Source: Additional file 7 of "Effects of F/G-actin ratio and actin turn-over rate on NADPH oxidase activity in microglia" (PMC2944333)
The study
The authors alter the actin cytoskeleton of the mouse microglia cell line Ra2 with toxins, LIM kinase-1 (LIMK1) expression or cofilin knock-down, and measure actin turn-over and superoxide production.

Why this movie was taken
It is an example of the photobleaching (FRAP) experiments. Live Ra2 cells express β-actin-YFP (green), which reports actin. Additional files 7-9 share one caption listing movies a, b and c; by file order this is probably a: cells expressing wild-type LIMK1 at a low level (LIMK1-WT80), with the bleached region over podosomes. Nothing printed in the frames confirms this; b and c are LIMK1-DN80 (kinase-dead) cells. Single confocal sections (0.8 µm deep), 37°C. By the methods, two baseline images are taken, a circular region 6 µm across is bleached by laser, then images follow every 5 s for 2-3 min. No clock or scale bar; the file repeats frames (about 29 distinct of 90). The white vertical line at the left is not explained.

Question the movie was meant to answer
Does β-actin-YFP fluorescence return in the bleached region, and if so how fast?

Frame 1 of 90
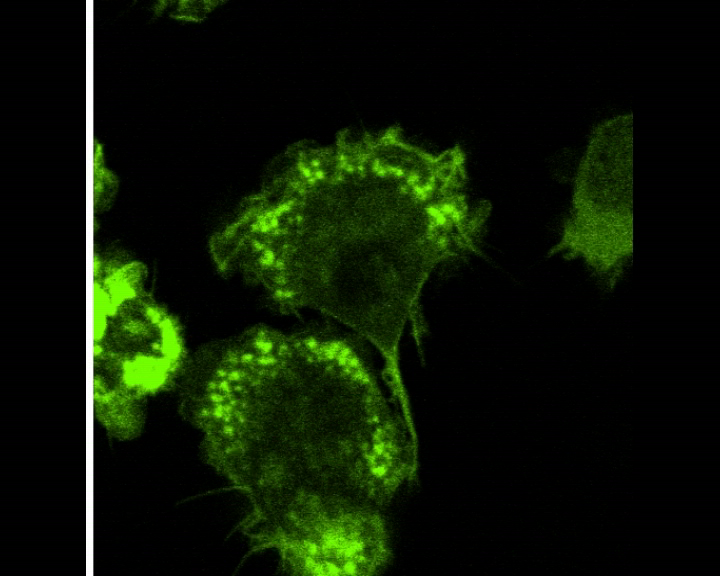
These Ra2 microglia are attached to the substrate and polarised, with much of their actin built into podosomes. β-actin-YFP reports both filaments and free monomer, so the dense puncta are probably podosome cores and the dim haze in the cell bodies is largely unpolymerised actin. In the central cell the puncta form an arc just behind a ruffled, spiky leading margin, while the opposite side narrows into a thin tail, as in a migrating cell. The cell below carries a similar peripheral belt and a few fine retraction fibres or filopodia. The rounded neighbour at the edge has patches too saturated to compare, and the cell on the far side shows mostly diffuse actin without puncta in this section.

In podosomes of other cells, Arp2/3 nucleates branched filaments in the core, and cofilin helps sever and disassemble them, returning monomer for reuse. LIMK1 phosphorylates and inactivates cofilin, so extra wild-type LIMK1, if this is that line, could slow the cycle.

Bleaching will destroy YFP without necessarily removing actin. Recovery would then require unbleached actin to enter and, at the cores, be incorporated as subunits exchange or new podosomes form. No bleached spot is evident, so this appears to be the steady-state baseline.

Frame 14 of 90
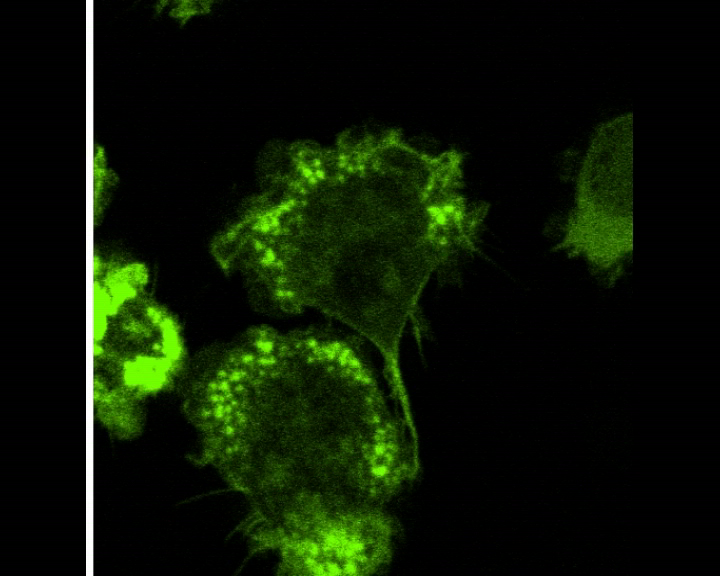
The laser has now bleached the YFP on a cluster of podosomes in the central cell, in the part of the arc just behind the leading ruffle. Their cores were steady through the baseline, then vanished together within one imaging step, while podosomes on either side and the ruffle's outer edge kept their signal. Coordinated disassembly would be unlikely to stop so sharply, so the actin cores are probably still there but dark.

A dim haze remains in the bleached patch, with no clear puncta yet. Free monomer diffuses across a few micrometres in seconds, so unbleached monomer has probably begun mixing in, while filament subunits must be replaced by slower turnover.

The cells otherwise keep behaving normally: the central cell's thin lamella spreads as faint veils beside the arc, and small ruffles form on the neighbours. Continued protrusion implies that actin is still assembling outside the bleached region.

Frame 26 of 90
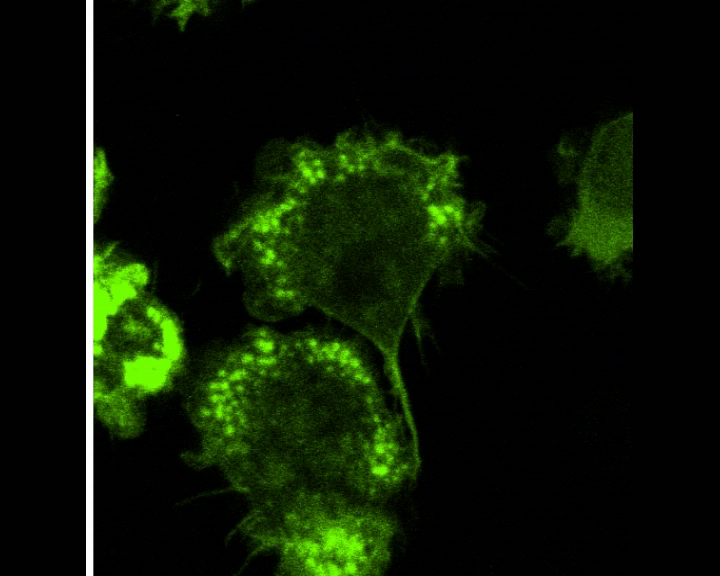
Actin is returning to the bleached podosome patch, and its two pools differ in pace. About 25 s after the patch first went dark, if each new image is 5 s apart, the core sites have regained about 30% of their lost signal, and no core is yet as bright as its unbleached neighbours. The diffuse cytoplasm just inside them has already refilled to about 80% of the level around it. Unbleached monomer has therefore probably mixed in, leaving incorporation into filaments as the slower step. One cell cannot show whether LIMK1 restraint of cofilin sets that pace.

The unbleached podosomes on either side keep their positions and arrangement. That supports the earlier reading that the bleached cores are dark rather than dismantled, and fits the podosome lifespans of 1-5 min reported in other cells [PMC3457939].

Meanwhile, the central cell's flank facing its lower neighbour spreads a thin, rounded lamella with a faint rim, and the far-side cell raises a small looped ruffle. Actin assembly, probably Arp2/3-driven, therefore continues at these edges while the podosome belt stays put.

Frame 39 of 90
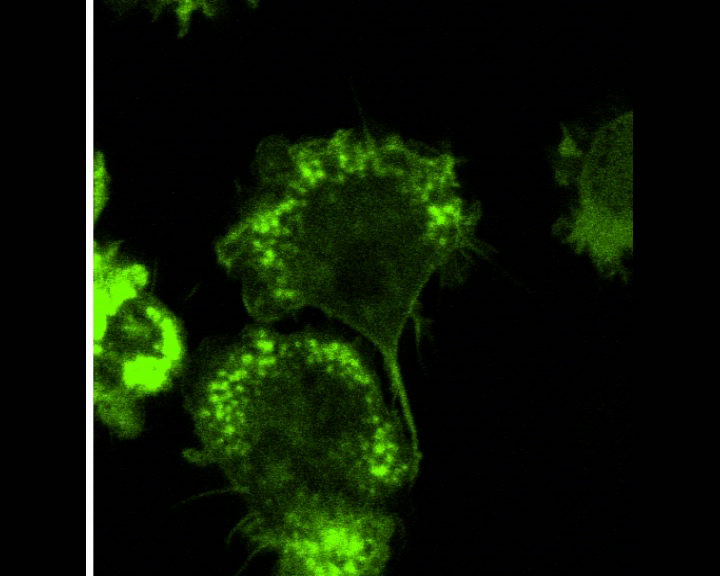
Actin subunits are now being incorporated at the bleached podosome patch, which has regained about 40% of its lost signal some 45 s after it first went dark. Moderately bright puncta emerge from the haze behind the ruffle, still dimmer than the unbleached cores. Diffusing monomer would give an even haze, so these puncta suggest that labelled actin is entering filament-rich cores.

Most of the puncta reappear where cores stood before the bleach, and the flanking clusters mostly hold their places, so subunit exchange within persisting cores is the likeliest route. New podosomes or ruffle actin folding over the patch could still contribute.

At the front, a thin filopodium-like spike stands out beyond the ruffle. About 4 µm of it appears between one image and the next, roughly where a fainter trace stood at baseline, so an existing filament bundle probably swung into the section rather than growing that fast. The far-side cell's small ruffle gathers into a brighter, pointed fold, and the lamella facing the lower neighbour reaches close to that cell. The cells therefore still assemble actin at their edges, and the bleach has not visibly stalled it.

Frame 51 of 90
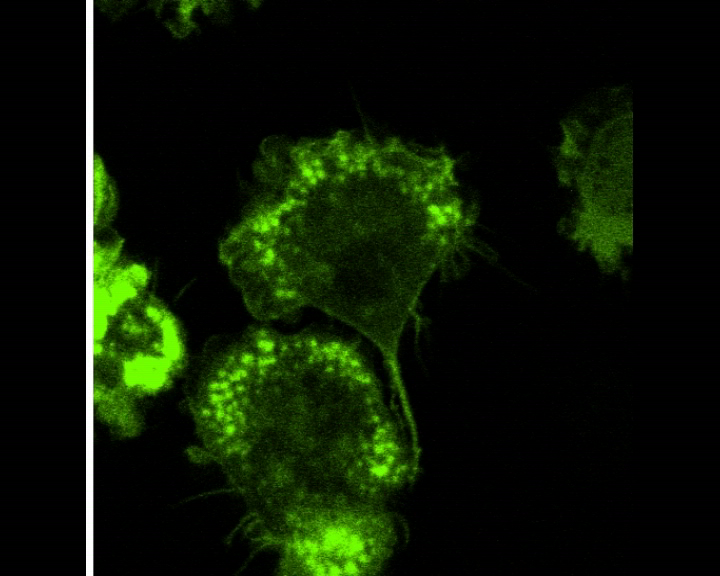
Actin exchange in the bleached podosome patch continues at a slowing pace: about half of the lost signal is back roughly 65 s after the patch went dark, up from about 40%. The puncta form a more continuous row and a few look sharper, at sites where cores stood before the bleach, though most remain dimmer than the unbleached cores. In dendritic cells, actin in podosome cores recovers with half-times of 20-40 s [PMC3609734]. The signal here is still climbing, so filaments continue to take up labelled subunits.

The flanking podosomes and those of the lower cell largely keep their arrangement, which still favours subunit exchange within standing cores over wholesale rebuilding.

The cell edges remodel faster. The far-side cell spreads a faint veil above its body, and the central cell's veil beside the podosome arc curls into a thin, brighter rim. Its lamella facing the lower neighbour stops advancing at its leading tip, close against that cell, but a new faint lobe begins to push into the gap beside the tip, toward the tail. On the opposite flank a small veil stays spread and becomes ribbed, probably as actin bundles form within it.

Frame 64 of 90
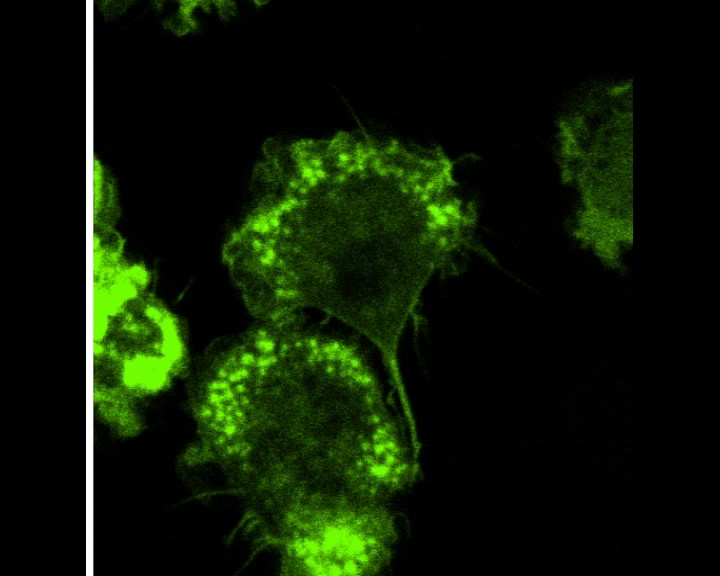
Labelled actin is still entering the bleached podosome patch. Its row of puncta brightens clearly, but unbleached podosomes in both the central and lower cells brighten together by up to about 10%, probably a shift in focus, so only part of the gain is exchange. Relative to those podosomes, the patch has regained roughly 50-60% of its lost signal about 85 s after it went dark. Its puncta remain dimmer than the brightest flanking cores, which keep their places, as expected for slow exchange within standing podosomes.

The clearer activity is at the cell edges. The lobe that began to push out beside the central cell's lamella crosses the narrow gap to the lower cell and becomes a folded, streaky bridge about 4 µm wide, with a short spike beside it. Branched and bundled actin probably drive this; the section cannot show whether the cells adhere or merely overlap.

The lower cell also spreads a faint veil from its outer flank, and a curved spike extends from the central cell's front. Thus edge actin reorganises within about 20 s while the podosome belt persists.

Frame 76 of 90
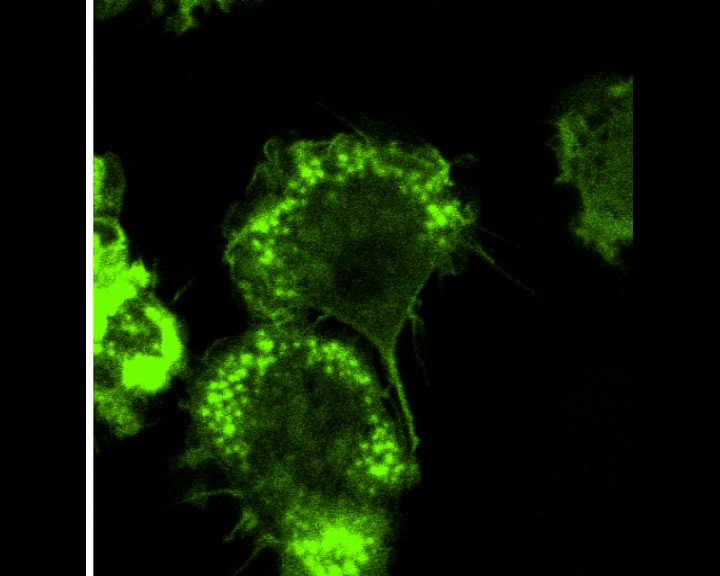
Actin in the bleached podosome patch keeps rising slowly. Measured against unbleached podosomes, which themselves brighten further in both cells before easing, about 60-70% of the lost signal is back roughly 105 s after the patch went dark. The row of puncta keeps the pattern of the cores that stood there before the bleach, and the flanking cores stay put, so slow subunit exchange in standing podosomes remains the simplest reading.

The cell edges keep changing. On the central cell, a faint rounded veil spreads outward beside the podosome arc, probably driven by Arp2/3-branched actin. The lamella facing the lower neighbour becomes grainier, with weak spots near its margin; these could be early actin foci or small folds, and are too faint to call podosomes. The bridge persists, and the contact between the two cells widens slightly toward the tail. At the front, the long thin spike swings sideways by about 20° in 20 s about its base, so its filament bundle probably pivots with the moving lamella or membrane rather than being firmly attached along its length.

The rounded neighbour also widens a veil, and its looped ruffle opens with a brighter rim.

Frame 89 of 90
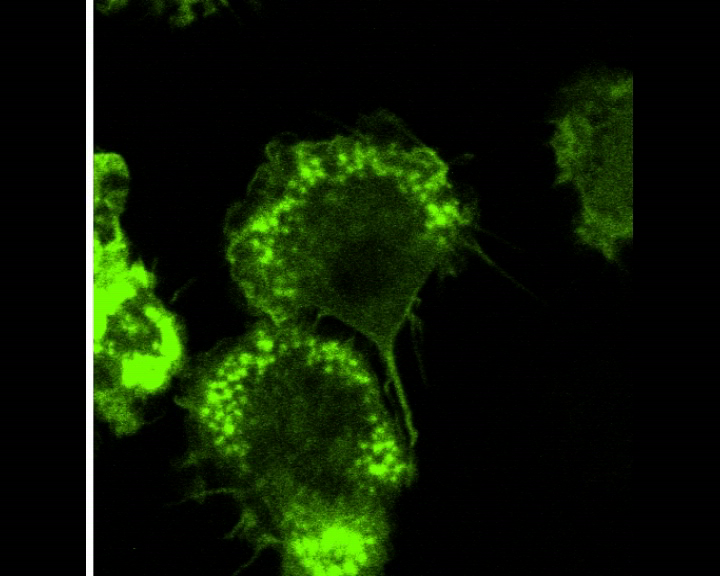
The bleached podosome patch ends the movie partly refilled with actin. Relative to unbleached podosomes it has regained about 63-76% of the lost signal roughly 125 s after going dark, with only a small gain in this interval. Its puncta sit mostly where cores stood before the bleach, and the flanking cores largely hold their places. So β-actin-YFP does return, quickly at first and then slowly, with about half back in the first minute or slightly more. That fits subunit exchange within standing cores better than rebuilding; the remaining deficit may be slowly exchanging filaments or cores that have become smaller.

Actin at the edges is still remodelling. A faint, rounded veil grows about 2 µm outward from the central cell's front, probably pushed by Arp2/3-branched filaments, while the ruffled corner outside the bleached patch continues a slow retreat. The bright fold of the bridge becomes pointed, but the contact itself does not narrow: signal still fills the gap between the two cells for about 5 µm, so they stay joined or overlapping. The weak spots inside this lamella persist, which makes early podosomes somewhat more plausible than passing folds. The rounded neighbour's veil also widens and fills with actin.

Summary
These Ra2 microglia concentrate actin in podosomes, whose cores probably keep their shape while subunits cycle between filament and monomer. At baseline (frame 1) the central cell carried an arc of cores behind a ruffled margin and a thin tail opposite. By frame 14 the laser had darkened one cluster, sparing those on either side. Taking 5 s per distinct image, core sites had regained about 30% of the lost signal after 25 s (frame 26), while the diffuse cytoplasm beside them was already about 80% refilled. Puncta emerged by about 45 s (frame 39, about 40%), formed a row by 65 s (frame 51, about half) and reached about 63-76% at 125 s (frame 89). Most reappeared where cores stood before the bleach, and flanking cores largely held their places, which favours exchange within standing podosomes, although some new cores could have formed. Meanwhile the cells spread veils, swung a spike and formed a folded bridge to a neighbour, so edge actin reorganised faster than the podosome belt.

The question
Yes, β-actin-YFP returns. The patch falls to about a third of its baseline signal, then recovers fast at first and slowly later, still incomplete when the movie ends. A single-exponential fit gives a half-time of roughly 30-40 s for the part that recovers, similar to the 20-40 s reported for podosome actin in dendritic cells [PMC3609734]. This is approximate: the stated 5 s interval is assumed, all podosomes brighten by about 10-20% late (probably focus), the nearby ruffle draws back toward the patch, and no true plateau is reached. In Additional file 8, by file order the kinase-dead LIMK1-DN80 cell, a podosome patch regains about a third of its lost signal in the next image and about 95% by the fifth, which would be much faster if its interval is also 5 s. That direction fits wild-type LIMK1 slowing turnover, but one cell of each cannot establish it, and the cell lines are inferred from file order.

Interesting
1. The far-side cell changes from smooth, diffuse actin (frame 1) to a ruffled, spread edge (frame 89). Its dense body loses more than half its signal while the edge gains four- to fivefold, and the total in view does not fall, so actin is probably redistributed rather than bleached by imaging. Thinning, focus or flow beyond the imaged part could contribute. Moderate confidence in the change, low in its cause. Test with z-stacks, a volume marker and a filament probe.

2. The central cell's lamella sends a lobe into the gap (frame 51), forming a folded bridge to its lower neighbour (frame 64); the contact stays about 5 µm wide to the end (frame 89). This could be adhesion or mere overlap. The event is clear; adhesion is uncertain. Test with membrane dyes in two colours and adhesion markers.

3. Faint spots persist inside that lamella late in the movie, while the established belt stays put. They could be early podosomes, meaning new ones form in fresh lamella; folds remain possible. Low to moderate confidence. Test by longer TIRF imaging with cortactin and vinculin, and Arp2/3 inhibition.

